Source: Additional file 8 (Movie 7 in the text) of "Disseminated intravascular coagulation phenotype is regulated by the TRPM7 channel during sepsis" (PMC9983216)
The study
The authors test whether TRPM7 takes part in coagulation during endotoxemia, using cultured endothelial cells, mice, rats, patient samples and zebrafish larvae with or without CRISPR disruption of trpm7.

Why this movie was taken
It belongs to a set comparing blood flow in saline- and endotoxin-injected larvae. At 4 days post fertilization, larvae received 20 nL into the heart, here endotoxin (LPS, 100 ng); about 24 h later, anesthetized and in agarose, they were filmed by confocal microscopy in a segment of the caudal vein above the midgut. Green is fli1:eGFP, labelling endothelial cells (vessels) and platelets (thrombocytes). Single panel. The file caption says Tg(fli1:eGFP)y1 without trpm7 disruption, but the main text cites this file as the endotoxin-injected trpm7 crispant, so genotype is unsure. Methods give one image every 2 s for 60 s, but the file has 36 frames, so exact timing is unsure. No scale known.

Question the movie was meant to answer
How many green-labelled platelets can be seen moving through this vein segment during the recording?

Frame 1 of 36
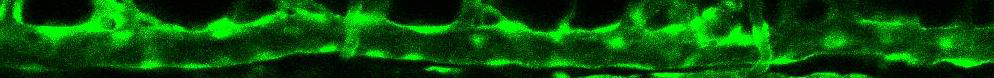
The caudal vein carries blood from the tail back toward the heart through a tube of flat endothelial cells. fli1:eGFP outlines this lining, and its thickened bright patches along both walls are probably the endothelial cell bodies around their nuclei, with thinner cytoplasm between them. On one side the lining joins branches that arch around dark, unlabelled tissue. Red cells carry no reporter, so most of the blood is invisible here. According to the study, thrombocytes, the nucleated fish equivalent of platelets, also carry eGFP.

Healthy endothelium keeps these cells circulating. In other systems, endotoxin makes endothelium adhesive and procoagulant, so platelets can stick, be consumed in clots or slow down with the blood. The movie asks how many still travel through this segment a day after LPS. Whether this larva has intact trpm7 is uncertain, so its flow cannot yet be assigned to either genotype.

At this moment the vein is continuous and its lumen open, with no obvious labelled plug. Several compact spots lie within the vessel outline, mostly in one half of the segment. They could be thrombocytes, free or attached, or endothelial cell bodies on the near or far wall. The dim lumen haze is probably out-of-focus endothelium. A single frame cannot show flow; spots that shift or vanish would be the circulating candidates.

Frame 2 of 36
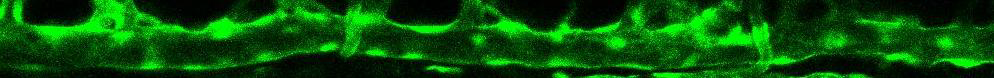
The blood may be carrying one faint thrombocyte through the vein, low in the lumen near the wall opposite the branches. In the first image a small dim profile lies close to that wall, just outside the more heavily labelled of the two bands that cross the vein. One image later it is gone, and two still dimmer profiles lie between the bands along the same wall. They are close to the limit of detection, so this is a candidate, with no firm direction.

The compact spots that were candidates in the first frame are all still in place, so they are more likely endothelial cell bodies on the near or far wall, or thrombocytes stuck to it, than cells carried by the blood.

The two crossing bands also stay anchored. They are probably endothelium, either folds or struts in the lumen or small vessels passing over it, and neither visibly seals the lumen. Red cells are unlabelled, so the scarcity of labelled traffic says little about flow itself.

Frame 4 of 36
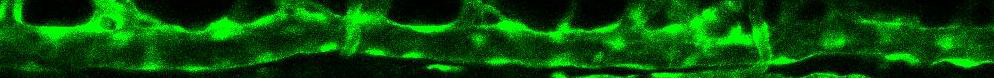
A clear thrombocyte has probably entered the vein and is being carried along it. In the first image of this interval a small profile appears at the end of the segment beyond the more heavily labelled band. One image later nothing is there, but two compact profiles lie inward of that band: one near the band and a sharper one, nearer the wall opposite the branches, on the way to the other band. Endothelium does not relocate like this, and neither profile was there before. Both may even be one cell caught twice while the image was being collected, so I would count one cell, travelling away from the heavily labelled band.

The oblique labelled patch leaning inward from the wall near that band keeps its position, which fits endothelium, or possibly a thrombocyte held on the wall, better than a cell carried by blood.

The endothelial outline stays continuous and the lumen shows no labelled plug. The crossing bands flex or change in sharpness only slightly.

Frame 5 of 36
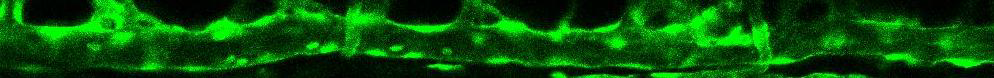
The blood has carried the previous thrombocyte onward, and at least one more has probably come into view. About half a dozen compact, oval profiles now lie inside the lumen, mostly along the wall opposite the branches. Three straddle the less heavily labelled crossing band in a loose row. They sit where a cell from the last image would be after moving about a third of the segment away from the heavily labelled band, and they are probably one cell caught several times, because each image seems to sum successive sweeps.

A close pair and a separate profile lie further on, past the less heavily labelled band. They are too far ahead to be the same cell, so they are probably one or two others. The half dozen profiles therefore mean roughly two or three thrombocytes rather than six.

Their small size, smooth outline and sudden arrival fit thrombocytes better than endothelial cells. Running along one wall could reflect slow near-wall flow, rolling or brief contact, which endotoxin might favour, but one image cannot show adhesion.

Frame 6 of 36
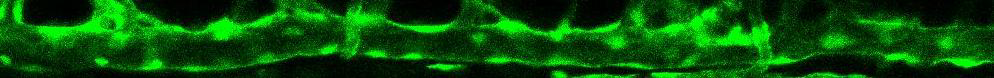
The blood has moved the passing thrombocytes further along the vein, which now gives their direction. The row that straddled the less heavily labelled crossing band is gone. Three profiles with similar spacing lie past that band along the same wall opposite the branches, the last at the very end of the segment. Each sits about 30 percent of the segment beyond its earlier counterpart, the same step as in the interval before, so one cell is being carried away from the heavily labelled band. This would place the heart in that direction.

The close pair and the profile ahead of the row have left, as cells already further along should. A dimmer profile in mid-lumen near the end may be one more.

A step of about ten vein widths per image leaves little room for adhesion: the cell runs close to the lining without being held. One of the three profiles overlies a fixed endothelial patch and only brightens it. Flow therefore persists in this vein after LPS, with no labelled plug.

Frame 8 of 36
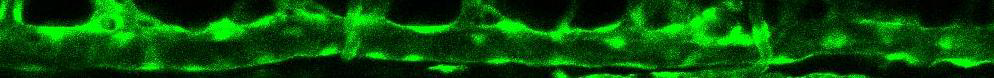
The blood has now cleared the last cell of the passing group, and no clear new thrombocyte has entered. The two compact profiles near the wall opposite the branches, at the end of the segment beyond the less heavily labelled crossing band, vanish in the first image of this interval and do not return. The endothelial patch that had looked brighter beside them returns to its usual flat outline, as expected if a cell had been passing over it.

The oval patches still fixed within the vessel outline are more likely endothelial bodies, or firmly held thrombocytes. The empty lumen now reflects a gap between cells rather than proof of stopped flow.

The vein itself changes slightly: around the less heavily labelled band the wall opposite the branches moves outward while the branched side moves much less, so this stretch widens a little. As the vein lies above the midgut, that wall probably faces the gut, and relaxing pressure from it is a likely cause, though filling of the vein could do the same.

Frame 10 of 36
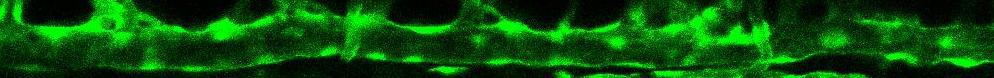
The vein is still mostly in the gap between thrombocyte passages, although one faint cell may be starting across. In the last image a dim profile appears just beside the fixed compact cell beyond the more heavily labelled crossing band, at the end where earlier cells came in, with a fainter one behind it. It is weak, perhaps because the cell lies out of focus, so I would hold it as a candidate.

The fixed compact cell near the extreme end softens in one image and recovers without leaving its place. A circulating thrombocyte would have moved on, so this is more likely an endothelial cell body shifting slightly in focus. A firmly attached thrombocyte would look the same, so adhesion after LPS is not excluded.

Around the less heavily labelled band the vein goes on widening slightly as the wall opposite the branches moves outward. No labelled aggregate is building on any patch. With red cells unlabelled, the lull cannot show whether blood has slowed.

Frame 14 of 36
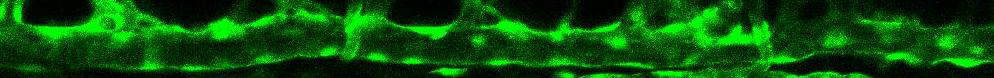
Two clear thrombocytes are now in the vein, after a fainter one that probably crossed first. In the first two images dim, evenly spaced profiles lie between the bands and then beyond the less heavily labelled one. They fit the faint candidate moving downstream, probably out of focus. In the third image a small sharp profile lies just inward of the heavily labelled band.

In the last image that cell has moved on. It appears as a compact bulge below the smooth wall patch on the branched side, with fainter profiles at equal distances ahead of and behind it. This is best read as one cell caught three times while passing close to the lining, since an endothelial cell rounding up would not have these partners. The earlier group ran along the opposite wall, so thrombocytes are not confined to one side.

A second thrombocyte enters at the upstream end, beyond the heavily labelled band. The endothelium holds its outline, and the widening stretch around the less heavily labelled band is slightly broader again.

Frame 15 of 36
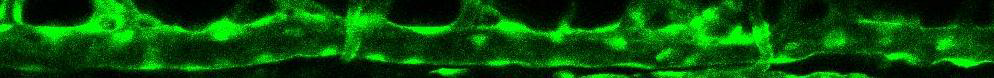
The blood is carrying two thrombocytes through the vein at once. The one that bulged beside the branched-side wall between the bands has reached the extreme end of the segment, downstream of the less heavily labelled band. Faint profiles at similar spacing trail behind it, as expected if the image caught the same cell more than once. The wall patch it passed is smooth and flat again, so it was in transit rather than adherent.

The second cell, which had just entered at the other end, has moved well into the segment. One profile lies just outside the heavily labelled band, and a larger, oblique one just inward of it, near the wall opposite the branches. The spacing and slant again fit one cell moving downstream while the image was collected. It passes the heavily labelled band without being stopped there, so that band does not close the lumen.

No thrombocyte is seen accumulating on the lining.

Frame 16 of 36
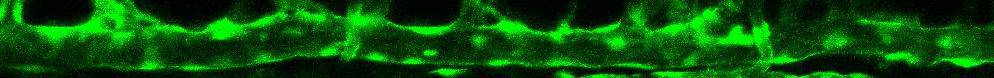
The blood has carried the second thrombocyte into the stretch between the crossing bands, while the first has left the segment. The second cell appears as a compact oval profile in the lumen nearer the less heavily labelled band, with a fainter profile on each side at nearly equal distances, the leading one beside that band. These sit about a third of the segment downstream of the profiles seen either side of the heavily labelled band. They are probably one cell caught three times rather than three cells.

The cell that touched the end of view beside the branch base is gone, so it too was in transit rather than held on the lining; leaving through the downstream end is the simplest exit.

Beyond the less heavily labelled band, three small, dim profiles lie in a row on the branched side. They could be a third, fainter thrombocyte running ahead, seen slightly out of focus, but this is only probable. No labelled cell is held on the wall.

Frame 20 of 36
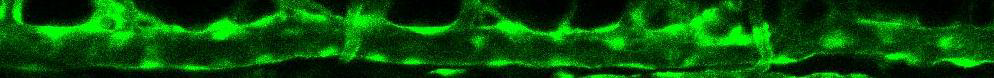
The blood has carried the oval thrombocyte through the downstream end of the vein. In the first image of this interval several compact profiles lie in a row near the wall opposite the branches, beyond the less heavily labelled band. Three of them match the oval cell and its two companion profiles, each moved on by about 30 percent of the segment, so they are probably that one cell caught repeatedly. One smaller profile in the row does not fit the set and may be another thrombocyte travelling more slowly near the wall.

One image later the row is gone, leaving a single small profile near the extreme end, which may be that slower cell leaving. The next two images show no new cell.

The matched steps confirm travel away from the heavily labelled band. The endothelium retains no newly arrived cell, so there is still no visible sign of a labelled clot. The stretch around the less heavily labelled band is now at its broadest so far, roughly a fifth wider than when the first group passed.

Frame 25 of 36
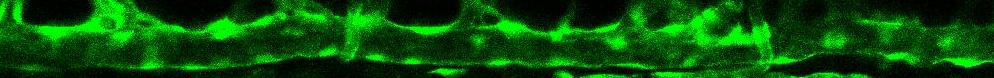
One more thrombocyte has probably brushed along the branched side of the vein, perhaps with a second. In the first image of the interval a small bulge juts into the lumen from the smooth wall patch between the crossing bands. A dimmer profile lies downstream, close to the branched-side wall, and a third further along may be another cell. One image later the bulge is gone and two profiles lie beyond the less heavily labelled band; one image after that only a faint spot remains near the end. This fits a cell moving downstream by about a fifth of the segment per image, slower than those before it.

An earlier thrombocyte passed the same wall patch, so the stream may steer cells along this side. No hold on the lining needs to be invoked, because the cell kept moving. It was not seen upstream first, so it may have joined from a branch or come into focus late.

The last two images show no moving cell, and no labelled cell accumulates anywhere.

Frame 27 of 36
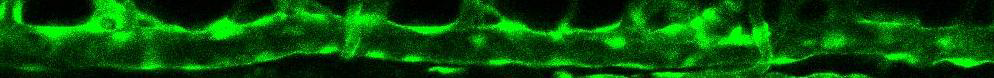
The vein narrows in its middle stretch. Around the less heavily labelled crossing band the wall opposite the branches moves inward over these two images, carrying its endothelial bodies with it, while the branched side shifts far less. The distance between the walls falls by about a tenth, undoing part of the slow widening before. Stretches toward both ends keep their width, so this is a local squeeze and not a shift of the larva. The vein lies above the midgut, so a gut contraction pressing on it is a likely cause, although the gut itself is not labelled.

In the last image a thrombocyte is probably entering from upstream: a small profile lies just outside the more heavily labelled band, beside the fixed compact cell there, with a fainter one behind it. It stands clearly above the background and has no counterpart one image earlier.

The branched-side wall patch that twice carried a transient bulge stays flat, so the lining kept nothing from those contacts.

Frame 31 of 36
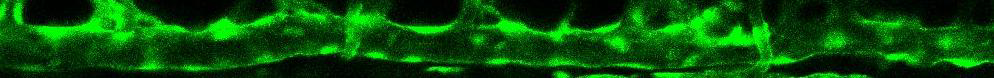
Two thrombocytes have been carried along the vein in turn, and a third is entering. The first, just seen entering outside the heavily labelled band, appears in the first image as three small compact profiles at equal spacing between the bands, one of them against a fixed patch. One image later three profiles with similar spacing lie beyond the less heavily labelled band, the last at the edge of view. Each has moved about 40 percent of the segment. Three separate cells in step could look the same, but the recurring even spacing favours one cell caught three times per image.

The next image shows the same sequence restarting, with a row of profiles upstream of the heavily labelled band. In the last image a similar row lies between the bands, so a second cell has followed almost the same path. Behind it, two dim profiles at the upstream end are probably the third.

These cells travel clear of the lining with no sign of being held, which argues for free flow without visible aggregates after LPS.

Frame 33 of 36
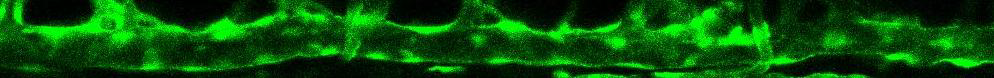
Labelled traffic is now denser, with two thrombocytes in the vein in the first image of this interval. The leading one, previously between the bands, has moved about a third of the segment and appears as small profiles beyond the less heavily labelled band. One image later it has left, except perhaps for a profile near the branched-side wall at the downstream end.

The following cell, which had just entered, shows in the first image between the bands near the wall opposite the branches, where it could be mistaken for a sharpening of the endothelium. One image later its profiles lie on either side of the less heavily labelled band, again about 30 percent of the segment further on. It too passes that band without stopping, so blood has a way past it.

Two faint profiles at the upstream end in the last image are probably another thrombocyte coming in. The narrowed stretch around the less heavily labelled band is slowly widening again, and no labelled aggregate is building.

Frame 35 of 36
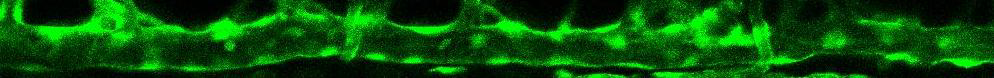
The blood is carrying one clear thrombocyte, and probably a second close to it, down the vein as the previous one leaves. In the first image the earlier cell is at the downstream end. Two compact profiles lie close together just inward of the heavily labelled band, one of them near the wall opposite the branches, with a fainter signal over the band itself. Sitting nearly side by side, they may be two cells.

One image later both are gone. A slanted profile lies between the bands, another beside the less heavily labelled band, and a sharp, rounded one beyond it, just off a fixed patch on the branched-side wall, with a fainter neighbour. The first two fit a step of about 30 percent of the segment, the usual rate here. The rounded profile could be the same cell caught later in the image or the front one of the two.

The endothelium and both bands hold their places, with no labelled aggregate. Whether the rounded cell is passing or touching the wall cannot be judged from one image.

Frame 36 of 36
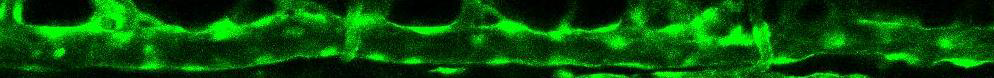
The blood has carried the last thrombocytes toward the downstream end of the vein, so the rounded cell beside the branched-side patch was passing rather than adhering. Its place is empty. Three profiles now lie beyond the less heavily labelled band, a bright oval one near the end with a fainter one ahead and another behind. The trailing and leading ones match profiles from the last image after a step of about 30 percent of the segment; the bright one may belong to the same cell or to a second.

Across the movie I would estimate about nine clear thrombocytes in transit, with up to six fainter ones, so roughly 9 to 15. The many profiles per image overstate the number, because one cell is probably caught several times. All the cells that could be followed moved away from the heavily labelled band, and none was seen to stay on the lining or build a labelled clot. One larva of uncertain genotype cannot show whether LPS or trpm7 altered circulation.

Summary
The caudal vein returns blood from the tail through an endothelial tube outlined by fli1:eGFP. Red cells are unlabelled, so flow shows only when labelled cells, read here as thrombocytes, pass; fli1-driven GFP is known to label circulating zebrafish thrombocytes (PMC3388482). Times assume 2 s per image and are approximate.

Labelled cells cross in one direction, from the more heavily labelled crossing band past the less heavily labelled one. Most advance about 30 to 40 percent of the segment per image, or ten or more vein widths, so a crossing takes about three images. After a faint candidate in frames 1-3, a first group passed in frames 3-6 (4-10 s), a faint cell probably in frames 10-12, two clear cells in frames 13-18 (24-34 s), and one or two slower ones on the branched side in frames 21-23 (40-44 s). From frame 27 to the end (52-70 s) four or five more followed closely.

Wall contacts were brief and no labelled clot formed. The vein also changed calibre around the less heavily labelled band: it widened by about a fifth from frame 5 to about frame 20, narrowed by a tenth by frame 27, then widened again.

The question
About nine clear thrombocytes moved through the segment, with up to six fainter ones, so roughly 9 to 15. Counting every profile would give several times more, because a passing cell usually appears as two to four evenly spaced profiles in one image, which then shift downstream together. Frames 3-6 (two or three cells), 13-18, and 27-36 carry most of the count; frames 27-29 show the cleanest passage. The count is inferred by linking profiles, so trains of separate cells cannot be fully excluded, faint cells may be lost, and cells near the wall may be missed. Fixed compact cells were excluded. In the paper's saline movie (Additional file 6) a similar search finds about 2.8 moving profiles per image, against 1.8 here, but that is one short recording of another larva. With the genotype uncertain, the number cannot show an effect of LPS or trpm7.

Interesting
1. Profiles in one image sit about a tenth of the segment apart much more often than chance predicts, and the set moves on together. One cell caught in several sweeps that are combined into one image explains this best; thrombocytes travelling in evenly spaced trains would be the alternative. Confidence is moderate to high. Faster single-sweep imaging, or the acquisition settings, would settle it, and the same correction would apply to counts from any companion movie recorded this way.

2. The wall opposite the branches bows in and out while the branched side and both ends barely move. As the vein lies above the midgut, gut contractions pressing on it are a likely cause; changing venous filling is another. The movement is well supported, its cause is not. Filming gut wall and vein together would test whether the squeeze also shapes the bursts and lulls of passing cells, which with so few cells could be chance.

3. Two labelled bands cross the vein and stay anchored, yet thrombocytes pass both. Published caudal vein pillars average 1.7 µm across and 11 µm long (PMC10706262), so about a sixth as wide as long, whereas these bands are roughly half as wide as the lumen. The heavily labelled one has two bright edges and runs on past the wall of the vein, as a small overlying vessel would. Confidence is moderate. A z-stack with a perfused dye would show whether blood passes inside or beneath them.

